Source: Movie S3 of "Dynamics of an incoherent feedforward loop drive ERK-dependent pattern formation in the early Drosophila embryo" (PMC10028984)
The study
The authors switch on Ras/ERK signalling with blue light (OptoSOS) in living Drosophila embryos and film transcription of the ERK-responsive genes tll, hkb and byn. Tll is a known positive and Hkb a known negative regulator of byn.

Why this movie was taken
To test a light input of limited duration. Otherwise wild-type embryos carrying OptoSOS, MCP-mCherry and byn-MS2 received high-intensity blue light on one half of the ventral surface, away from the poles, only from nuclear cycle (NC) 10 to 13, about 45 min. The movie shows NC14. Left: raw fluorescence; bright nuclear foci of MCP mark active byn transcription, and the red-tagged OptoSOS component appears in the same channel. Right: segmented nuclei; orange marks nuclei with a burst in that frame, the others are dark blue. Spinning disk, 40x, maximum projection, one image per 30 s. Timer (mm:ss) counts from the start of NC14, 00:00 to 31:30. Scale bar 10 µm.

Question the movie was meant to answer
After this light input, when in NC14 is byn transcribed, in how many nuclei, and for how long?

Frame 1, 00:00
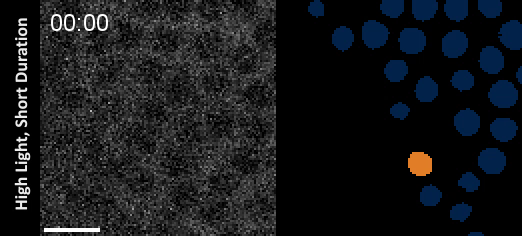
The system is the syncytial blastoderm: thousands of nuclei sharing one cytoplasm beneath the embryo surface, about to be enclosed by membrane during NC14. Normally the receptor Torso activates Ras and ERK only at the poles. ERK relieves repression by Capicua, so *tll* and *hkb* switch on; Tll then promotes *byn*, a hindgut gene, while Hkb excludes it from the extreme posterior. Here OptoSOS bypassed Torso, its light-driven recruitment of SOS to the membrane activating Ras in ventral nuclei that would not normally express *byn*. Because the light ended with NC13, the experiment asks whether *byn* can be transcribed after its trigger is gone, presumably through Tll protein already made, and how lingering Hkb might limit it. MCP binding nascent MS2 RNA reports transcription live.

At the start of NC14, *byn* is essentially silent. Nuclei are probably just re-forming after mitosis, which clears nascent transcripts: they appear only as faint, dark areas excluding fluorescence, and the segmentation recovers just part of the field, with small, unevenly sized nuclei. One nucleus is scored active, but I see no distinct MCP focus at its position in the raw image, so this may be a noise call rather than a real burst.

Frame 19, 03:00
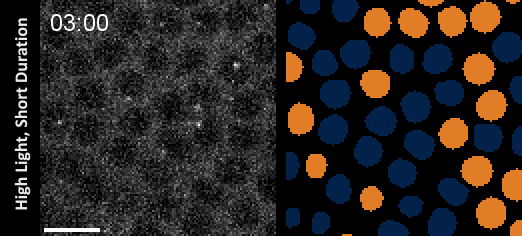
*byn* starts within about a minute of NC14 in at least one nucleus. An MCP focus appears there at 01:00 and persists to 03:00, so polymerases keep loading on that locus. Weaker foci follow in a few other nuclei, including one near the field centre and one on the opposite side by 03:00. So soon after mitosis, an activator is probably already waiting, most simply Tll protein made during the light; residual ERK activity or slow recovery of Capicua repression could also contribute.

Nuclei meanwhile rebuild and swell into clearer MCP-poor discs, and segmentation now covers the whole field. That filling-in took minutes, probably too slow for a mitotic wave across about 40 µm, so it more likely reflects improving nuclear contrast.

Nearly 40% of nuclei are scored active, but many calls flicker between frames without a distinct focus: six nuclei newly called on at 01:00 are all off again at 01:30. The onset is real but patchy, and the true active fraction is probably lower.

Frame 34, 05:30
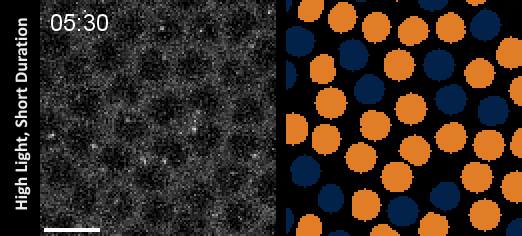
The ventral nuclei are joining the *byn* response in growing numbers, still with no light driving Ras. At 05:30 about two-thirds are scored active, against nearly 40% at 03:00, and more small MCP foci are visible. The central locus stays bright throughout, consistent with continued reinitiation, while the early strong focus fades to near background by 05:00, as expected if bursting pauses. New foci appear in nuclei on the other side of the centre from about 04:30.

Recruitment is scattered rather than a sweeping front, which suggests that each locus crosses its activation threshold stochastically under a shared activator. Tll made during the light, or still being translated from persisting *tll* mRNA, is the likely source; falling Hkb could also contribute. Neither is visible here.

The rise is uneven: two nuclei called on at 04:30 are off at 05:00 and on again at 05:30, and six others switch off at 05:30 while eleven switch on. Many foci are close to the noise, so the trend is firmer than the count. The segmented nuclei are now more uniform and rounder.

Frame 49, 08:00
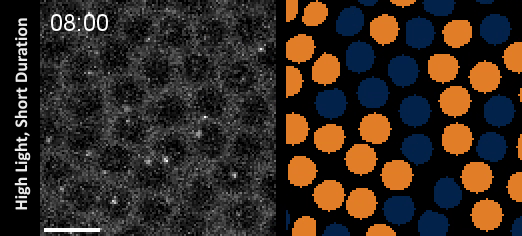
The ventral nuclei keep *byn* switched on in a patchy, bursting pattern, with no clear net recruitment. Distinct MCP foci turn over: the long-lived central locus is bright to 07:00 and then fades gradually, keeping about three-quarters of its strength at 08:00, as expected when polymerase loading slows and the engaged polymerases finish one by one. Another locus to one side is strong to 07:00 and fades faster, to about half. A focus just below the centre persists throughout, one near the lower edge strengthens, and another appears by 07:30 and is clear at 08:00. Individual loci thus start and stop independently while the activator, probably Tll made during the light, still supports transcription. Any residual Hkb would be expected to lower the odds of bursting, but this cannot be tested here.

The scored fraction swings from about half at 06:00 to nearly three-quarters at 07:00, under half at 07:30 and back to about 60% at 08:00. Independent loci should largely average out, so the drop of ten nuclei within one 30-s step probably reflects detection near the noise. The rise to two-thirds at 05:30 therefore should not be read as sustained growth.

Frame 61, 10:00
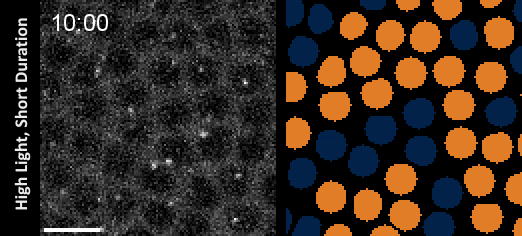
The ventral nuclei hold *byn* in a bursting steady state, with individual loci trading places while the scored fraction is about 60% at both 08:00 and 10:00. One focus toward the lower edge fades by 10:00, while new foci appear near the upper side around 09:00 and lower down by 09:30. A locus beside the centre stays weak until 09:30, then brightens, probably because polymerases begin loading again. New starts roughly replace those that stop, so the activating input is not yet visibly failing ten minutes into NC14 without light. Stored Tll, or *tll* mRNA still being translated, remains the simplest explanation.

Two neighbouring foci just below the centre persist throughout but exchange rank: one is brighter at 08:00, the other at 09:30. That supports locus-by-locus bursting under a shared activator. One of them overlaps the rim of a nucleus scored off, so the calls may miss or misassign real transcription as well as count noise.

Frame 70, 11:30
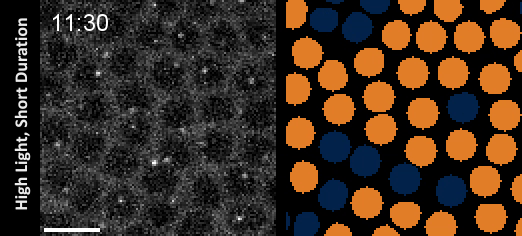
The ventral nuclei widen their *byn* response by 11:30, some loci holding while others trade places. The formerly bright locus beside the centre weakens sharply by 10:30 and stays weak. Another locus, up and to one side of it, is brightest at 11:00 before fading. Meanwhile a focus on the upper side that was already visible strengthens to 11:30, as does one farther across the field, and one near the lower corner stays on with only a dip at 11:00. Of the neighbouring pair below the centre, one dims at 11:00 and then becomes the brightest spot in view, as expected if polymerase loading resumes on that locus.

The scored fraction rises from about 60% to 77%, and distinct foci rise with it, from about 14 to 18. Because the two measures agree, some of the recruitment is probably real rather than flicker. The brightest focus borders a nucleus scored off, again suggesting misassignment. Activator, probably Tll, therefore still seems sufficient, and any remaining Hkb is not silencing *byn* across the field.

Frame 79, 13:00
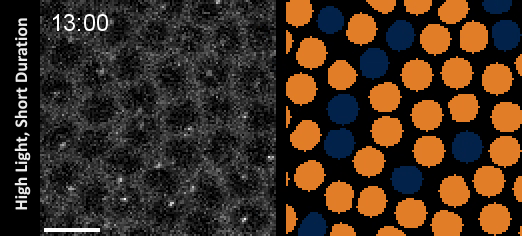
The ventral nuclei remain competent to transcribe *byn*, but strong bursts thin out briefly: distinct MCP foci halve from about 18 at 11:30 to 9 at 12:00, then return to about 13 by 13:00. The strong locus just below the centre loses half its signal by 12:00 and stays weak. That fall, within one frame, is faster than I would expect from polymerases finishing alone, so movement of the focus or noise may contribute. The two upper foci that were strong at 11:30 also drop to about half by 13:00. One farther across flares at 12:30 and is then lost, while the locus near the lower corner stays bright throughout, so loading continues there. New foci appear toward the lower edge at 13:00, so starts still occur, yet none matches the brightest one at 11:30.

The scored fraction dips to about 60% at 12:30, then rises to nearly 80% at 13:00 with fewer distinct foci than at 11:30, so it is not tracking transcriptional strength. Declining Tll could weaken bursts this way, but 90 s cannot separate that from ordinary bursting.

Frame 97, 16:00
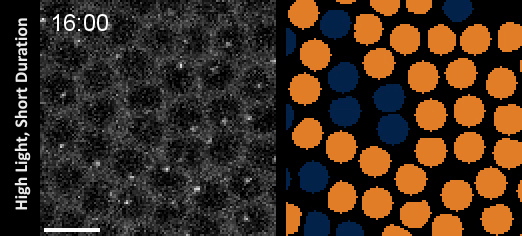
The ventral nuclei recover strong *byn* bursts, so the dimming at 13:00 was most likely ordinary bursting or noise rather than the start of Tll loss. A locus toward the lower edge holds a distinct MCP focus through most of the interval and is bright at 15:00 and again at 16:00, as expected if polymerases keep loading. A new focus becomes clear above the centre at 15:30 and is brighter at 16:00, and several weaker foci appear to one side of the centre. Sixteen minutes after NC14 began, loci can still start strongly without light, so enough activator, probably Tll, remains.

The scored fraction stays near 75–80%, no more than the usual flicker, so recruitment looks close to a plateau. Four neighbouring nuclei on the other side of the centre are off together at 16:00, and none shows a distinct focus. Two have been off since 15:00, another only in this frame. This could reflect locally lower activator or more Hkb, but chance is just as plausible so far.

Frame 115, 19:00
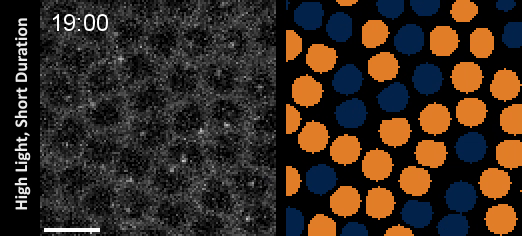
The ventral nuclei are transcribing *byn* less, the first fall here that builds over several minutes rather than flickering. The scored fraction drops from about 80% at 16:30 to roughly 70% at 17:00–18:00 and 60% at 19:00. MCP foci thin out too: the strong loci toward the lower edge and above the centre fade by about 18:00. A central locus stays bright to 18:30 and then dims, while a focus below it lasts to the end, so bursting continues. Fewer starts may therefore be replacing the loci that stop, as expected if Tll is declining without new ERK input. However, 60% was also scored at 10:00, so a lull or weaker detection is still possible.

Off calls gather near the upper and lower sides, while most central nuclei stay on, possibly reflecting uneven activator. Of the four neighbours off at 16:00, three switch on by 17:00, which argues against a stably repressed patch; the fourth stays off throughout.

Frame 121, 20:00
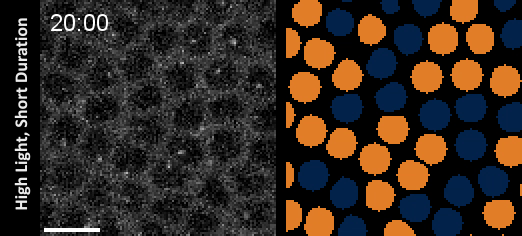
The ventral nuclei continue to lose *byn* transcription, though this further fall rests on one frame: about 62% are scored active at 19:00 and 19:30, then 55% at 20:00. The MCP foci agree with it. New bursts still start at 19:30, one in a central nucleus and others toward the upper side, but by 20:00 the central one is gone, as are the bright loci near the lower corner. The locus below the centre persists but is dimmer. More loci are thus stopping than starting, which fits weakening support from Tll, although neither Tll nor Hkb is visible here.

The losses are partly clustered. Two neighbouring nuclei beside the centre stop at 20:00, next to one off since 19:30 and another off throughout. Meanwhile a distinct focus persists from 19:30 in an upper nucleus and two nuclei nearer the centre switch on, so the suggestion at 19:00 that activity was withdrawing toward the centre is weakened. Chance pausing of independent loci remains plausible.

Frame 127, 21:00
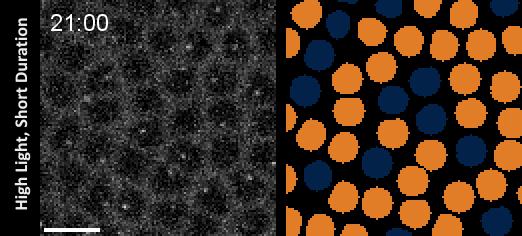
The ventral nuclei have not shut *byn* down: the fraction scored active stays near 55% at 20:30, then rebounds to about 70% at 21:00. Strong bursts do not recover with it, because only six to eight loci carry a distinct MCP focus, about half as many as around 16:00. The gradual weakening since 16:30 is therefore still visible in the foci, even though the extra dip in calls at 20:00 was transient.

Some new starts have MCP support. A locus toward the lower edge becomes distinct by 20:30 and persists, a nucleus just beside the centre brightens at 21:00, and another below and across from it gains a focus as it is scored on. Meanwhile an upper locus flares at 20:30 and dims within 30 s, and the long-lived one below the centre is weaker. Many nuclei newly scored on show no clear focus, so the rebound is probably part real reinitiation, part noise.

Two of the four clustered off nuclei switch back on, favouring pausing over stable repression there. Enough activator, presumably Tll, evidently remains for new bursts.

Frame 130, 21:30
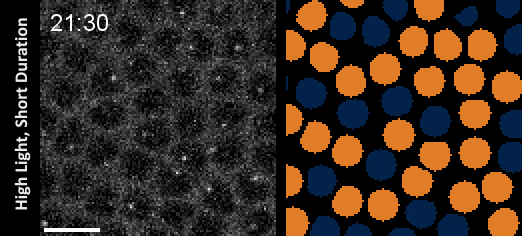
The ventral nuclei burst more strongly at 21:30 even though fewer are scored active: distinct MCP foci rise from about 8 to 14, while the scored fraction falls from roughly 70% to 60%, near the 55–60% usual since 19:00. The rebound in calls at 21:00 was therefore probably mostly flicker, but a real pulse of reinitiation follows. A decline from the 75–80% plateau at 16:00 remains plausible, though no shutdown is visible.

The loci still trade places. The focus beside the centre that brightened at 21:00 weakens, although its nucleus stays scored on. Meanwhile the locus below the centre brightens to be among the strongest in view, another toward the lower side strengthens, and a distinct focus appears in an upper nucleus. Polymerase loading thus remains strong at several loci more than 21 minutes after NC14 began without light, consistent with residual Tll supporting fewer bursts.

Several nuclei along the lower margin switch off together, but one nearby switches on. Two neighbours beside the centre stay off, so local Hkb or low Tll is possible, but chance is not excluded.

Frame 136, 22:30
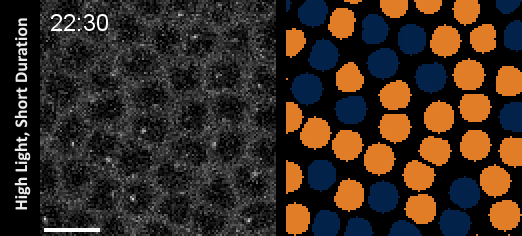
The ventral nuclei show no net loss of *byn* activity: about 60% are scored active at 21:30, 55% at 22:00 and 60% again at 22:30, within the flicker. The central locus brightens steadily, as expected if polymerases keep loading, while the strong one below the centre fades by 22:30. Its neighbour across from it is brightest at 22:00 and then weakens. Without light, the activator, probably Tll, still permits strong individual bursts.

Two nuclei beside the centre that I had suggested might have high Hkb or low Tll switch on, one at 22:00 and the other at 22:30, so stable repression there is unlikely. Meanwhile three neighbours above the centre switch off together at 22:30, joining others already off toward that side. That partly revives the idea of activity retreating toward the centre, but one frame cannot exclude chance pausing. A clear focus near the lower side lies in a nucleus scored off, so the calls still miss some transcription.

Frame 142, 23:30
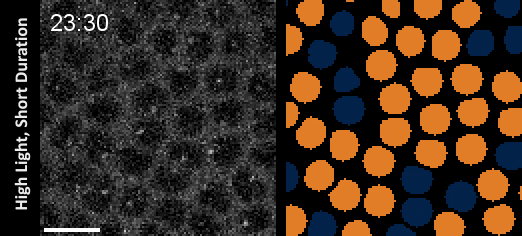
The ventral nuclei stay competent to transcribe *byn*, but their calls and their MCP foci now diverge. The fraction scored active climbs from about 60% at 22:30 to 65% and then 70%, while most distinct foci dim. The central locus that was brightening weakens by 23:30, and so do several in the lower half, as expected if fewer polymerases are loaded. A focus beside the centre persists and is the brightest left, and a weaker one above it is distinct from 23:00. The rise therefore probably does not mean stronger transcription. Lower Tll could reduce output per locus, but a similar dimming at 13:00 reversed.

The neighbours above the centre that were off at 22:30 switch on, one at 23:00 and two at 23:30, so activity retreating toward the centre again looks unlikely. Two adjacent nuclei below the centre go off at 23:00 and stay off, consistent with ordinary pausing. The clear focus in a nucleus scored off at 22:30 is still visible at 23:00, when that nucleus is called on, confirming a missed call.

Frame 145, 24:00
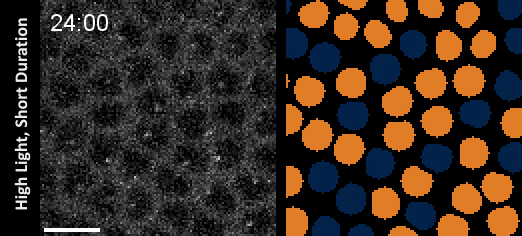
The ventral nuclei keep bursting, and the rise to 70% at 23:30 falls back: roughly 62% are scored active at 24:00, with about ten nuclei going off and six coming on. That turnover within 30 s is too large to read as a change in the activator; it probably mixes real pauses with calls near the noise.

A few loci have MCP support. The focus beside the centre stays the brightest, so its polymerases probably keep loading, and the nearby central one persists. A new focus appears on the opposite side of the centre, at the lower rim of a nucleus scored on. One nucleus just below and to the side of the centre goes off as its focus disappears, which fits a real stop. The upper focus that was distinct since 23:00 dims.

One of the adjacent pair off since 23:00 switches back on, supporting pausing over stable repression there. Enough activator, probably Tll, still permits starts.

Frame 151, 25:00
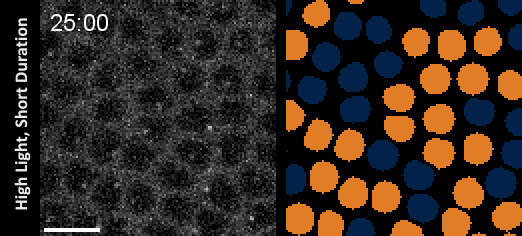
The ventral nuclei can still start strong *byn* bursts at 25 minutes, but nothing shows lasting growth: about 62% are scored active at 24:00, 65% at 24:30 and 55% at 25:00, all within the usual flicker. The brightest locus at 24:00, beside the centre, stays distinct at 24:30 and fades by 25:00, as expected if loading stops and engaged polymerases finish. A nearby one then recovers: its nucleus is off at 24:30 and on at 25:00, when a sharp MCP focus sits at its rim, as expected if polymerases resume loading. A lower locus flares at 24:30 and dims within 30 s, while one near the lower corner stays distinct. Residual activator, probably Tll, thus still supports a few strong loci.

Seven neighbouring nuclei above and to one side of the centre are off together at 25:00, none with a clear focus. Only one was off throughout; three were on at 24:30. Locally falling Tll or lingering Hkb could cause this, but earlier off clusters reversed, so persistence is the test.

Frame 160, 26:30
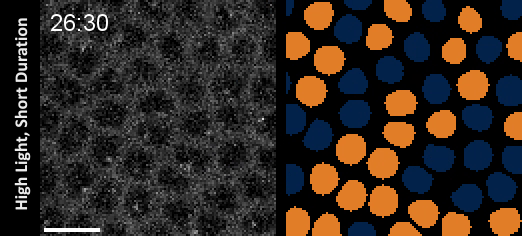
The ventral nuclei are sustaining fewer strong *byn* bursts, although the loss is still gradual and patchy. The scored fraction holds at 55–58% through 26:00 and slips to about 52% at 26:30, one of the lowest values since the plateau but within flicker. The sharp central focus lasts through 25:30, weakens at 26:00 and is no longer distinct at 26:30, as expected if loading pauses and engaged polymerases finish. A new focus appears near the far side in a nucleus scored on since 26:00, so starts have not ceased.

Of the seven neighbours off at 25:00, four switch on by 25:30 and three of these are on at 26:30, so the group as a whole was not stably repressed. The other three stay off for the full 90 s, possibly because Tll is low or Hkb remains. Below the centre, three nuclei stop together at 26:30 beside others already off. Declining Tll would explain this thinning, but it is not visible here, and earlier lulls reversed.

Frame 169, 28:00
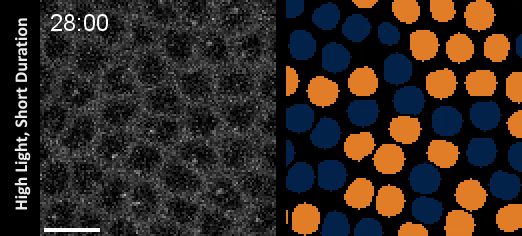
The ventral nuclei hold *byn* at the reduced level reached at 26:30: about 52% are scored active at every time to 28:00, so starts balance stops. Two loci below the centre keep MCP foci throughout, as expected if polymerases keep reinitiating. A third, toward the lower corner, flares at 27:30 and then dims. None equals the strongest earlier bursts, consistent with weaker but not exhausted support, probably from residual Tll.

Activity redistributes along the upper side. Four nuclei in one corner stop one after another, leaving a group off by 28:00, while five toward the opposite corner start, though few show distinct foci. This stepwise change could reflect uneven Tll or Hkb, but earlier clusters reversed. Two nuclei in the off group below the centre restart by 27:00 and stay on, so their stop was a pause. Above and beside the centre, one long-off nucleus starts at 28:00 while two neighbours stay off.

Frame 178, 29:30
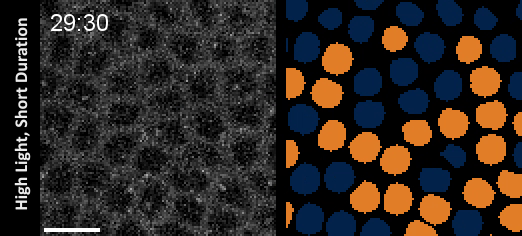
The ventral nuclei now transcribe *byn* more sparsely: the scored fraction drops from 52% at 28:00 to about 46% at 28:30 and stays there through 29:30, the lowest sustained level since the plateau. MCP foci agree. One toward the near side persists to 29:00 and then fades, and one below the centre is bright at 29:00 but weak by 29:30. A spot toward the lower corner remains distinct, so polymerase loading has not ended everywhere. Weakening support from Tll, without new ERK input, probably explains this, though Tll and Hkb are unseen.

Losses concentrate in the upper corner, where seven of nine active nuclei are off by 29:30, so the cluster of starts I noted there at 28:00 was mostly transient. Just below it, two nuclei start at 28:30 and stay on, and a third joins at 29:30. Above the centre, the nucleus that started at 28:00 stops by 29:00, while its off neighbours remain silent, possibly through low Tll or residual Hkb.

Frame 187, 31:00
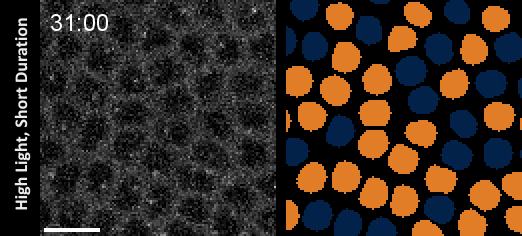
The ventral nuclei still transcribe *byn* at 31 minutes, and the low at 29:30 partly reverses: about 46% are scored active then, 56% at 30:00 and 57% at 31:00. The sub-50% level was therefore a lull rather than a step toward shutdown, although activity remains below the 75–80% plateau. Distinct MCP foci are few and brief. A central one at 30:00 is gone by 30:30, others flare toward the upper side and lower corner at 30:30, and one appears at an upper nucleus at 31:00. Short bursts from few loci fit reduced but not exhausted support, probably residual Tll.

Three nuclei in the upper corner restart at 30:00, and two are still on at 31:00. Above the centre, two off nuclei start, one at 30:30 and the other at 31:00, so stable repression by Hkb is unlikely there; two neighbours stay off. Meanwhile three adjacent nuclei beside the centre go off together at 30:30 and stay off, which could still be ordinary pausing.

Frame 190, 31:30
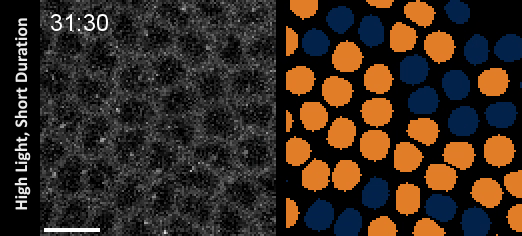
The ventral nuclei are still bursting at the end of the movie, more than half an hour after the light input ended. The scored fraction moves from 57% to about 65%, with ten nuclei switching on and six off, which is ordinary flicker. MCP support is sparse: a sharp focus appears at the rim of an active nucleus below the centre and another at the lower edge, while the upper focus disappears and its nucleus is no longer segmented.

Two of the three adjacent nuclei off since 30:30 restart, so theirs was a pause. The long-off pair above the centre stays silent; low Tll or residual Hkb remains possible.

Overall, *byn* started within about a minute of NC14, peaked near 75–80% of nuclei around 13–16 minutes, then weakened without shutting off. Stored Tll probably bridges the gap after light. Because many calls lack distinct foci, persistence is firmer than the active fraction.

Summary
The ventral nuclei of this syncytial embryo do not normally transcribe *byn*. OptoSOS bypassed Torso and activated Ras/ERK there during NC10–13. ERK relieves Capicua repression, allowing *tll* and *hkb* expression; Tll then promotes *byn* and Hkb opposes it. The movie shows only the later response, in NC14 without light. The signal around the nuclei stays low and flat, whereas in a continuously lit embryo it climbs severalfold into bright cell outlines, as expected if OptoSOS is no longer held at the membrane here.

As nuclei re-formed at 00:00, *byn* was essentially silent. An MCP focus appeared in one nucleus at 01:00, and nearly 40% of nuclei were scored active by 03:00 and two-thirds by 05:30. Some loci then held while others started and stopped. The scored fraction reached about 75–80% at 13:00–16:30, fell to about 60% by 19:00 and fluctuated down to 46% at 28:30–29:30. It was about 65% at 31:30. Distinct foci show the decline more clearly, from about 15 per frame at 10:00–17:30 to about 5 after 25:00. Stored Tll, or *tll* mRNA still being translated, probably carried the response beyond the light, but neither is visible here. In a companion movie under high light, *tll* and *hkb* foci already appear before NC14, so both products could have been made in time.

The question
After the early light input, *byn* is transcribed from about 01:00 until the movie ends at 31:30, so its full duration exceeds what was filmed. At the broadest point (13:00–16:30), about three-quarters of the roughly 40–50 nuclei in view are scored active, followed by a partial, uneven decline. The frames at 00:00, 11:30, 25:00 and 31:30 show the silence, broad activity, thinning and persistence.

The companion movies give the contrast. Under continuous high light, *byn* starts similarly but falls below 20% of nuclei by 12:30, to about 5% by 16:00 and to essentially none from 21:30. Under continuous low light it persists at 40–60% to 31:30. Ending the high light early therefore gives the prolonged response of a weak input, as expected if continued ERK signalling builds up a repressor such as Hkb. The authors report no transcription in this region without light.

The movie answers partly. Onset and persistence of bursting are well supported by foci; the late 65% is less so, because late calls predict the next frame's MCP signal only weakly. Some foci lie beside nuclei scored off. One small field, without Tll or Hkb, cannot establish the cause.

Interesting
1. One locus starts within about a minute of NC14. This could mean that inherited Tll, or chromatin kept open through mitosis, carries memory of the signal. The early focus is fairly secure; the mechanism is a guess. Test: image tagged Tll with *byn*-MS2, degrade Tll at NC14 onset, and end the light at different cycles.

2. Late foci become sparse and dim even when the scored fraction rises, as at 23:30 and 31:30. Burst size may fall before loci lose competence. Background fluorescence barely changes, so general bleaching is unlikely, though noisy calls contribute. Confidence is moderate. Test: calibrated traces for each nucleus, with an MS2-free control.

3. Clusters of off nuclei look like chance: neighbours agree no more often than when traces are shuffled among nuclei. Individual nuclei do differ, some active in nearly every frame and others mostly silent, and nuclei active more often before 19:30 tend to be so afterwards. Of the pair above the centre that ends silent, one is off from 25:00 and the other from 27:00. Stable differences in Tll, Hkb or detection depth could cause this. Confidence is moderate for the differences, low for the cause. Test: repeat with *hkb* removed, and stain Tll and Hkb in the same embryo.

